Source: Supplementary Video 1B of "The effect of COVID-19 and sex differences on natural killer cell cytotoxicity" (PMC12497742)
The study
The authors take natural killer (NK) cells from the blood of patients hospitalized with COVID-19 (non-ICU wards) and of healthy donors, mix them with 721.221 tumor target cells, and compare steps involved in killing.

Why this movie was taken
It is the patient half of a live-imaging pair. Primary human NK cells were treated with Cresyl violet (red, cytolytic granules) and Tubulin tracker green (green, microtubules, used to follow the microtubule-organizing center, MTOC), and imaged with unlabelled-by-design 721.221 cells. Single panel, colour over a grey transmitted-light view; 60X oil objective. The methods give one image per minute for 80 min for patient cells; no clock or scale bar is seen in the supplied frames. The paper does not identify the two cells by size.

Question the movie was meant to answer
Where are the NK cell's granules and MTOC relative to the contact with the target cell, and does this change over time?

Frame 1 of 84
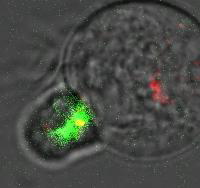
A natural killer cell from a COVID-19 patient is already attached to a much larger cell, almost certainly its 721.221 tumor target. I take the small cell as the killer because it alone carries strong Tubulin tracker signal; the paper does not identify the cells by size. In NK cells generally, activating receptors at such a contact build an immune synapse. Dynein draws lytic granules along microtubules to the MTOC, and the MTOC then moves to the synapse, so that perforin and granzymes are released onto the target alone. The movie asks whether this patient's cell completes and holds that polarization.

Here the NK cell looks at least partly polarized. It is pressed broadly against the target, and its tubulin is densest in a band running from mid-cell to near the contact. A compact Cresyl violet spot overlaps that band on the target side, as expected for granules gathered near the MTOC, although the MTOC itself is not resolved as a point. A weak granule signal remains farther back.

The target keeps a smooth, rounded outline without blebs, so there is no visible sign of killing yet. Its own Cresyl violet patch, deep inside, is probably dye in acidic lysosomes rather than delivered granules.

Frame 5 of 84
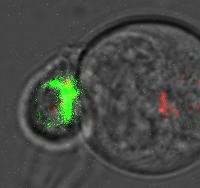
Within about four minutes, the NK cell has turned its microtubule array to face the target. The dense tubulin band first ran obliquely back from the contact into the cell, but by the third frame it lay alongside the contact and it has stayed there, with an arm now reaching back along the cortex. This probably reflects synaptic dynein pulling on microtubules to draw the MTOC forward; the cell also rounds up and shifts on the target, but that alone would not change the band's angle to the contact.

The granules have not clearly followed as one cluster. The compact Cresyl violet spot fades after the first frame, weak signal persists behind the band, and a patch now overlaps its end beside the contact edge. Granules may be dispersed or moving through the focal plane, so the fading is not evidence of secretion.

Thin membrane veils shift around the NK cell beside the contact, suggesting actin-driven probing. The target remains smooth and unblebbed.

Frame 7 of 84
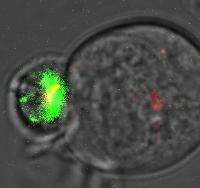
The NK cell's granules now appear to be converging on the microtubule array it has turned toward the target. Two minutes ago Cresyl violet was split between a patch at the end of the tubulin band and a weak spot behind it. Overlap then appears nearer the middle of the band, and now a brighter, elongated patch runs from its rear edge into its centre, with less signal left behind. Dynein carrying granules toward the MTOC would do this within minutes, though granules returning to focus could look similar. Either way, the recovered signal argues against the earlier fading having been wholesale secretion.

The patch still sits back from the contact, so the granules look gathered rather than docked. Tubulin stays concentrated on the target side, broadened along the contact, so polarization is holding, while small patches remain at the rear cortex.

Membrane folds keep shifting below the NK cell near the contact, and the target shows no blebs.

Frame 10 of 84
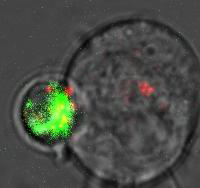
Some of the NK cell's granules now reach the target contact, but the pool has not settled into one cluster. Over the past three minutes, Cresyl violet first appears as separate spots at the end of the tubulin band, then as a large patch overlapping it, and now as small foci along the band. Two spots now lie on its target-facing side, one at the contact's edge and one farther along it; another remains near the cortex away from the contact. The convergence I described earlier was therefore not lasting.

Granules approaching the membrane along microtubules or through cortical actin could produce the forward spots, but rotation or focus changes could also regroup the signal this quickly. Nothing here shows fusion or delivery into the target.

Tubulin remains dense beside the contact, while an arm curves rearward, probably around the nucleus. Polarization is holding even as granule positions vary. The target lengthens by roughly a tenth and stands on thin, straight fibres along its underside, which look like the adhesions of a partly spread cell. Its deep Cresyl violet patch persists, and its outline remains unblebbed.

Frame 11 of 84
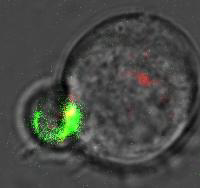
The NK cell now holds its microtubules tight against the target, and much of its visible granule signal has regrouped with them. Within a minute the broad tubulin mass has become a narrower band hugging the contact, continuing around the underside and up the rear cortex. This U probably wraps the nucleus, with the MTOC somewhere in the dense synaptic arm, though it is still unresolved.

The scattered Cresyl violet foci have given way to one compact patch overlapping the contact-side end of the band, consistent with dynein gathering granules near the MTOC. The bright spot at the contact's edge has dimmed to a faint trace, and the one near the cortex away from the contact is gone. Both cells' internal texture and edges also changed, so a shift in focus or rotation could explain much of this; the dimming is not evidence of secretion.

The target begins to round up. Its long axis shortens by roughly a tenth as it draws in the side that carried the straight fibres, as a spread cell does when it lets go of the surface, although the change of focus probably adds to the effect. It has no blebs, and its deep Cresyl violet patch is still present.

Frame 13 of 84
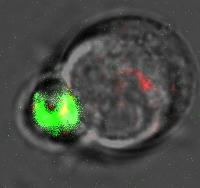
The NK cell's microtubule array now looks less biased toward the target. The weak arm running under the probable nucleus and up the rear cortex brightens into an almost closed ring, then a thick U, while the synaptic arm stays dense. New polymerization is possible, but both cells' edges and texture change too, so the focal plane has probably moved into more of the microtubule cage around the nucleus. The MTOC remains unresolved, and I cannot say it has left the synapse.

The granules stay with the synaptic arm but do not advance. Their compact patch first spreads faintly along it, with some signal at the contact's edge, then reappears as an elongated focus on the arm's inner side, farther from the target. Another small focus lies in the hollow of the U. This fits granules held near the MTOC rather than docked, though rotation could shift them similarly.

The target continues to round up, losing roughly another tenth of its long axis, which is a loss of spreading rather than damage. Its internal Cresyl violet patch lengthens, but its outline remains unblebbed; the pale crescents along its margin are probably refraction from the focus change.

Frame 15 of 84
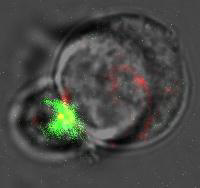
The NK cell's microtubules are again concentrated on the target side. The rear arm of the U is lost within a minute, and the array becomes a dense mass beside the contact with short arms spreading from it. Losing half a cage that fast fits the focal plane leaving it better than depolymerization, so the reduced bias I described last time was probably only a change of view. The arms now resemble an aster, and a compact Cresyl violet focus sits near its centre, as expected for granules gathered around an MTOC that is still unresolved.

A second granule patch stands out at the edge of the contact, just beyond the tubulin. The signal there was faint a minute earlier, so granules may have moved to the synapse's periphery. The patch straddles the boundary, however, and could instead be acidic vesicles of the target. A weak spot remains toward the NK cell's rear.

The target's own Cresyl violet now traces an arc, probably lysosomes around its nucleus. It shows no clear blebbing, so killing is not yet evident.

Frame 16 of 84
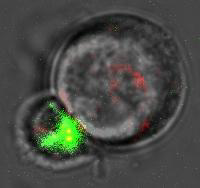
The NK cell keeps its microtubules and a granule pool on the target side while it shifts and rounds up slightly against the target. Tubulin remains densest beside the contact, with one arm reaching rearward again, probably around the nucleus. Within this mass, Cresyl violet now forms two compact foci instead of one, as if clustered granules had separated slightly or a second group had come into focus. Both remain set back from the membrane, so the pool still looks gathered rather than docked. Only a faint, speckled signal lies ahead of it at the contact, and weak signal persists toward the rear.

The patch at the contact's edge has faded to a thin band along the target's margin. It stayed with the target as the NK cell moved, which weakens my suggestion of granules at the synapse's periphery and favours target vesicles or stained membrane, though transferred material cannot be excluded. The target's internal Cresyl violet arc persists, and its outline remains round and unblebbed.

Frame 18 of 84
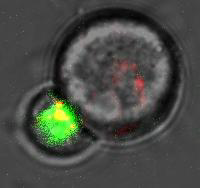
The NK cell regroups its granules into a larger cluster, while the target-facing bias of its microtubules becomes less clear. Cresyl violet first separates into several foci, one of them bright and just beyond the tubulin at the contact's lower end. A minute later most of the signal lies in one broad patch on the upper, synaptic side of the array, with only a small focus left at the front. Dynein gathering granules near the unresolved MTOC could do this, and the forward focus may have been a granule group that briefly outran the cluster. Its dimming does not show secretion, because rotation or defocus could hide it.

The tubulin wedge and its rear arm have merged into a rounded, more central mass. Both cells' margins also changed sharply, so a different focal plane is likely, and loss of polarization is not established.

The stain along the target's margin fades too, so it gives no support for delivery. The target remains round and unblebbed.

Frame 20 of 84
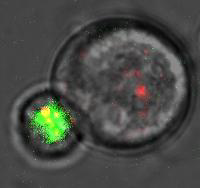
The NK cell's granule cluster breaks up again, and its largest visible group now lies away from the target. The broad Cresyl violet patch first becomes a diffuse patch in the synaptic tubulin band plus two foci on its rear side. A minute later one bright focus remains on that rear side, with smaller ones strung through the array and a faint spot at its target-facing edge. Granules moving both ways on microtubules, with kinesin countering dynein, could produce this, as could rotation or a focal shift.

The tubulin narrows into a band beside the contact, then becomes a compact, more central mass as the NK cell rounds up. The synaptic bias therefore returned only briefly, and the MTOC is still unresolved. Convergence in this cell looks repeated but unstable.

The target loses its marginal stain but keeps its deep patch. A clearer crescent of its cytoplasm appears near the NK cell, possibly a changed optical section, and no blebs are visible.

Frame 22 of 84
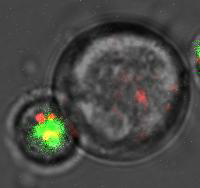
The NK cell pulls most of its visible granules together once more, then loses the cluster within a minute. The scattered Cresyl violet foci first become one large, elongated patch in the middle of the tubulin mass, as dynein-driven convergence would produce. The signal then divides into a curved patch still within that mass and two bright foci on its flank, the larger one outside the dense tubulin and set back from the target. Outward transport by kinesin is possible, but so is rotation or refocusing. The tubulin stays compact and only slightly biased toward the target.

A dim Cresyl violet signal at the contact persists and lengthens along the boundary. It may be a few granules at the synapse, but it could also be stained target membrane or vesicles, and it does not show release.

A second tubulin-bright, Cresyl violet-stained cell, probably another NK cell, appears beside the target's opposite side; contact is unclear. The target remains unblebbed, so any later death could have two candidate killers.

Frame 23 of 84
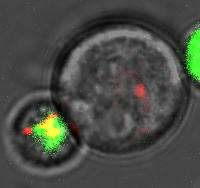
The NK cell has drawn most of its granule signal back into its microtubule array within a minute, though one group stays out. The curved Cresyl violet patch and the smaller flanking focus now form a continuous streak from the array's upper edge into its centre, as expected if dynein gathers granules toward the unresolved MTOC. The remaining focus lies at the tip of a short tubulin arm pointing away from the target. It may be the earlier larger flanking focus carried outward, but rotation could also have moved it. The tubulin is again somewhat nearer the target, yet the cluster stays set back from the membrane. The dim signal at the contact persists and does not show release.

The second cell now extends farther into view and appears to abut the target's opposite side. Its tubulin signal is intense and nearly uniform, so no MTOC or granule polarity can be read. It could be a second NK cell or a damaged, dye-loaded one. The target remains unblebbed.

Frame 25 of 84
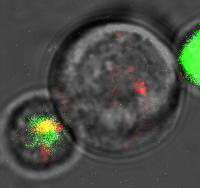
The NK cell regroups its granules on the target side, and one group now comes close to the contact. The Cresyl violet streak first breaks into foci along an arc of tubulin, while the outlying rear focus fades to a trace. A minute later most signal is one compact patch in the array, with a small focus ahead of it near the membrane and a dimmer group on the opposite flank. Dynein-driven clustering, with some granules moving beyond the MTOC, fits this, but rotation does too. The tubulin looks thinner and more diffuse, so firmer polarization is not shown, nor is release.

The dim stain at the contact is replaced by signal farther along the target's margin, outside the NK cell, which again favours target vesicles or membrane.

The second cell's tubulin retracts from part of its margin, then tapers toward the target, whose facing edge looks flatter. This reshaping favours a live cell, probably NK, pressing on the target and perhaps polarizing, although its signal is saturated. The target remains unblebbed.

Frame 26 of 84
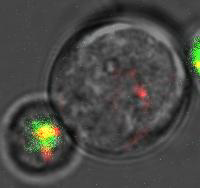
The NK cell holds its granules near the target for another minute instead of scattering them. The compact Cresyl violet patch lengthens toward the contact and joins the small forward focus, while the dimmer group stays on the opposite flank, just outside the tubulin. Granules moving between the MTOC region and the membrane would look like this, and the steady layout makes a pure rotation artefact less likely for this interval. The forward tip still stops short of the contact, so docking or release is not shown.

The second cell has receded toward the edge of view, and the target's flattened side has rounded out to occupy the space, so the pressing I described was brief. Its tubulin is no longer uniformly saturated, and a Cresyl violet focus now overlaps it, which supports an NK cell with granules; too little is visible to judge polarity. The target looks wider, more likely from this relaxation or a focus change than from perforin-driven swelling, and remains unblebbed.

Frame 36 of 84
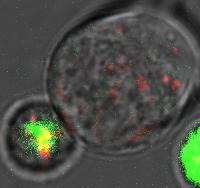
The NK cell brings a granule group right up to its target, the strongest sign of docking so far, but does not hold it there. A bright Cresyl violet focus first stands on the flank outside the tubulin. A focus next appears near the contact, then a large patch touches it for about two minutes. Within the next minute this fades to faint speckle, leaving a cluster in the target-biased tubulin and a small focus behind. The NK cell's total Cresyl violet rises by nearly a third as the patch forms and then only returns to its earlier level, so granules entering and leaving the focal plane, or retracting, fit at least as well as degranulation.

As the patch fades, a thin Cresyl violet stain appears just across the membrane, on the target's side of the contact, and strengthens over the following two minutes. Transfer of granule material could do this, but so could target lysosomes moving to the contact, and similar stain has come and gone before.

The second cell presses on the target again, recedes, then apparently crawls around its side, as a motile NK cell would.

The target now looks broader and less round, with more scattered Cresyl violet foci, several on the side the second cell had touched. Stretching, a changed optical section or early injury could each do this. No blebs are visible.

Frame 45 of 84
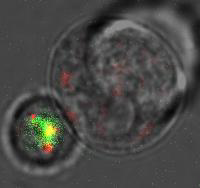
The target's interior is again divided by bright crescents, but this resembles a passing optical effect more than killing. As the second cell crawls along the target's underside, briefly touches it and leaves, the target rounds up; stretching therefore explains its earlier broad shape better than swelling. Over about six minutes crescents grow around a granular mass, with a clearer zone beside it, while a defocused body appears beyond it. Similar crescents ringed the target in the first twenty minutes and disappeared without harm, and a smooth round compartment, perhaps a vacuole or the nucleus, was faintly visible then too. Another cell overlapping out of focus would bend the light this way. Cytoplasmic retraction with ballooning is not excluded, but death is not shown.

In the NK cell, tubulin seems to condense around a granule cluster that lies slightly nearer the contact, as expected near an MTOC still unresolved. Much of the change comes in one step, when the target's Cresyl violet dims as well, so part of it is a change of focus or exposure. Two other granule groups stay at the array's ends, so convergence is incomplete. Cresyl violet along the target's contact margin lengthens, then shrinks to a patch, without proving delivery.

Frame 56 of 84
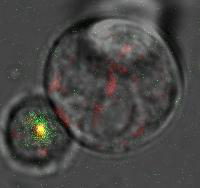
The NK cell now shows one granule cluster where there were three groups, but mainly because the outer groups fade, and the cluster does not advance to the synapse. Over about eleven minutes the Cresyl violet outside the cluster falls to about a third, leaving a trace at one end of the array. The cluster in the densest tubulin brightens by only about a fifth on the way and ends dimmer than it began. Dynein-driven convergence on the still-unresolved MTOC may supply some of that gain, but it does not account for the missing signal; dye loss or granules leaving the focal plane probably does, and secretion was not seen. The cluster edges toward the contact at first, then sits nearer mid-cell as the tubulin signal halves, through retreat, rotation or defocus. A Cresyl violet band stays on the target's side of the contact, still without proving delivery.

The target looks uninjured. Its bright crescents shrink and its granular mass recedes toward the side where the defocused body has shifted, which supports an overlapping cell moving away rather than ballooning. The target stays round, unblebbed and similar in size, and its deep Cresyl violet strengthens into a streak beside the smooth compartment, suggesting that its acidic lysosomes still hold dye.

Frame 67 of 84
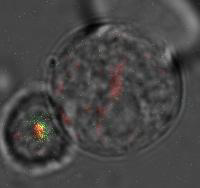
The NK cell now keeps its granules converged without delivering them to the synapse. For about eleven minutes the main Cresyl violet cluster stays inside the densest tubulin, near mid-cell and set back from a broad, flattened contact, whereas earlier clusters broke up within a minute or two. Small foci linger at the rear and on one flank, the latter fading. In other NK cells, adhesion through LFA-1 can drive dynein-dependent convergence before a cell commits to killing, so this one may be held at that step. The tubulin shrinks and dims more than the granules, perhaps from bleaching or probe loss rather than disassembly; the MTOC remains unresolved.

The target looks intact. As the defocused body shifts along its far side, the crescents shrink and its cytoplasm becomes evenly granular, further supporting overlap over injury. Its deep Cresyl violet streak and smooth compartment persist, while the band at the contact shortens into patches, without showing uptake. One small dark body stays on its margin near the NK cell, perhaps a vesicle or particle, but there is no general blebbing.

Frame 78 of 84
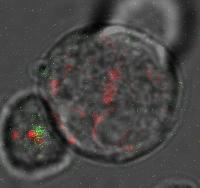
The NK cell's granules are slipping out of register with its microtubules, so the convergence held in the last interval is loosening without a move to the synapse. The Cresyl violet cluster first overlaps the densest tubulin, then shifts gradually to its rear side. It is now a compact focus farther from the target, while the tubulin keeps its distance from the contact. A second focus near the rear cortex strengthens and persists. Kinesin outweighing dynein could carry granules outward like this, though rotation could also separate them. The NK cell stays attached and flattens along a straighter contact, so adhesion outlasts granule polarization; the MTOC remains unresolved.

The target elongates toward the defocused body, briefly shows a pale internal area, then rounds up again, which suggests reversible deformation or overlap rather than lysis. Its deep Cresyl violet streak persists. The band at the contact lengthens again, without proving delivery. A small pale bulge now surrounds the dark body on its margin near the NK cell, perhaps a local bleb or vesicle, but there is no general blebbing.

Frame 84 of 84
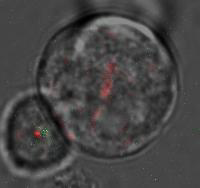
The NK cell ends the movie with its granules undelivered and most of its fluorescent signal gone. The slippage I described last time stops, but the cluster does not clearly tighten: over about six minutes the NK cell's Cresyl violet falls to about a third of its level, its rear focus fades to a trace, and only one small focus is left. Tubulin falls even further, to a small spot directly beside it on the target-facing side. The target's deep Cresyl violet keeps about two thirds of its signal, so the loss is greater in the NK cell. Secretion could remove granule dye, but it would not dim tubulin, and the focus never reaches the contact. Bleaching, probe loss or this cell leaving focus is likelier.

The remaining pair may mark the MTOC with granules held next to it. It moves little relative to the contact and stays set back from it, so polarization is not completed.

The target survives visibly intact, rounded and with its deep Cresyl violet streak. Its pale area comes and goes as the defocused body shifts, again favouring overlap over lysis. The pale bulge at its margin disappears within two minutes, arguing against spreading blebbing. Stain at the contact shrinks to a patch, still without showing delivery. No killing is seen here, but one conjugate cannot show that COVID-19 caused this.

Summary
A natural killer cell kills by adhering to a target, gathering lytic granules at its MTOC through dynein, and moving both to the synapse for secretion. Assuming one frame per minute, this patient cell adhered throughout but did not visibly complete the sequence. Its microtubules turned to lie along the contact within 4 min, and their target-side bias then varied, partly with focus. For the first 35 min or so, Cresyl violet granules repeatedly clustered and scattered within a minute or two. One group touched the contact at frames 32–33 but did not stay; stain appeared on the target's side of the contact as it faded. From about 45 to 67 min one cluster persisted near mid-cell, mainly because the outer groups faded. By 78 min it had slipped to the rear side of the tubulin, and by 83 min both signals had dimmed to small remnants. A second cell, probably another NK cell, touched the target on and off between about 22 and 40 min. The target rounded up from a partly spread shape over frames 10–13. The crescents inside it around frame 45 resemble those of frames 12–20 and are better explained by focus and an overlapping cell than by injury; it ended rounded, without general blebbing.

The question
The movie answers this partly. The granules usually lay within or beside the dense tubulin, set back from the contact, and their position changed repeatedly. The tubulin faced the target early (frames 1 and 5), was less biased by frame 22, and ended as a small spot on the granules' target-facing side (frame 84). Granules were split at frames 10 and 22, came nearest the contact at frames 25 and 32–33, and were most concentrated at frames 56–67. After frame 35 their average distance from the contact hardly changed, so a single cluster outlasted any approach to the synapse. In other NK cells convergence precedes commitment to killing [PMC9088006], so this cell may have stopped there. The MTOC was never clearly resolved, focus shifted, and no secretion reporter was present, so MTOC docking and degranulation cannot be judged.

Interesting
1. Cresyl violet stain on the target's side of the contact is brief at frames 22–23, but from frame 34, just after granules touched the contact, it returns and lasts in varying form to the end. It could be transferred granule material, stained membrane, or target lysosomes: melanoma cells send lysosomes to the synapse when attacked by T cells, which degrades perforin [PMC4785227]. The target also carries other dye patches, so the timing may be coincidence. Confidence in location and timing is moderate, in any meaning low. Test with LAMP1-tagged targets, granzyme-tagged NK cells and a secretion reporter.

2. The NK cell loses both signals: between frames 36 and 84 tubulin falls about fifty-fold and Cresyl violet about tenfold, while the target's deep Cresyl violet falls by less than half. Abrupt dips shared by both cells (as at frame 40) show that focus or exposure contributes. In the paper's healthy-donor movie Cresyl violet is also nearly lost by its end, yet tubulin stays bright, so bleaching under similar conditions need not remove the tubulin signal. Probe loss is one possibility, as NK cells express the efflux pump P-glycoprotein [PMC13125040]; defocus or real disassembly are others. Secretion could contribute to the granule loss only. Confidence in the loss is high, in its cause low. Test with an efflux inhibitor, unilluminated controls, z-stacks and fixed tubulin staining. If the probe is taxane-based, it might also alter polarization, so compare unprobed cells.

3. The second cell touches the same target repeatedly without staying (frames 23–40). The target may trigger weak activation, or this cell may be less adhesive. Confidence is moderate for brief contacts, low for the reason. Test with wider-field tracking, calcium imaging and LFA-1 blockade.

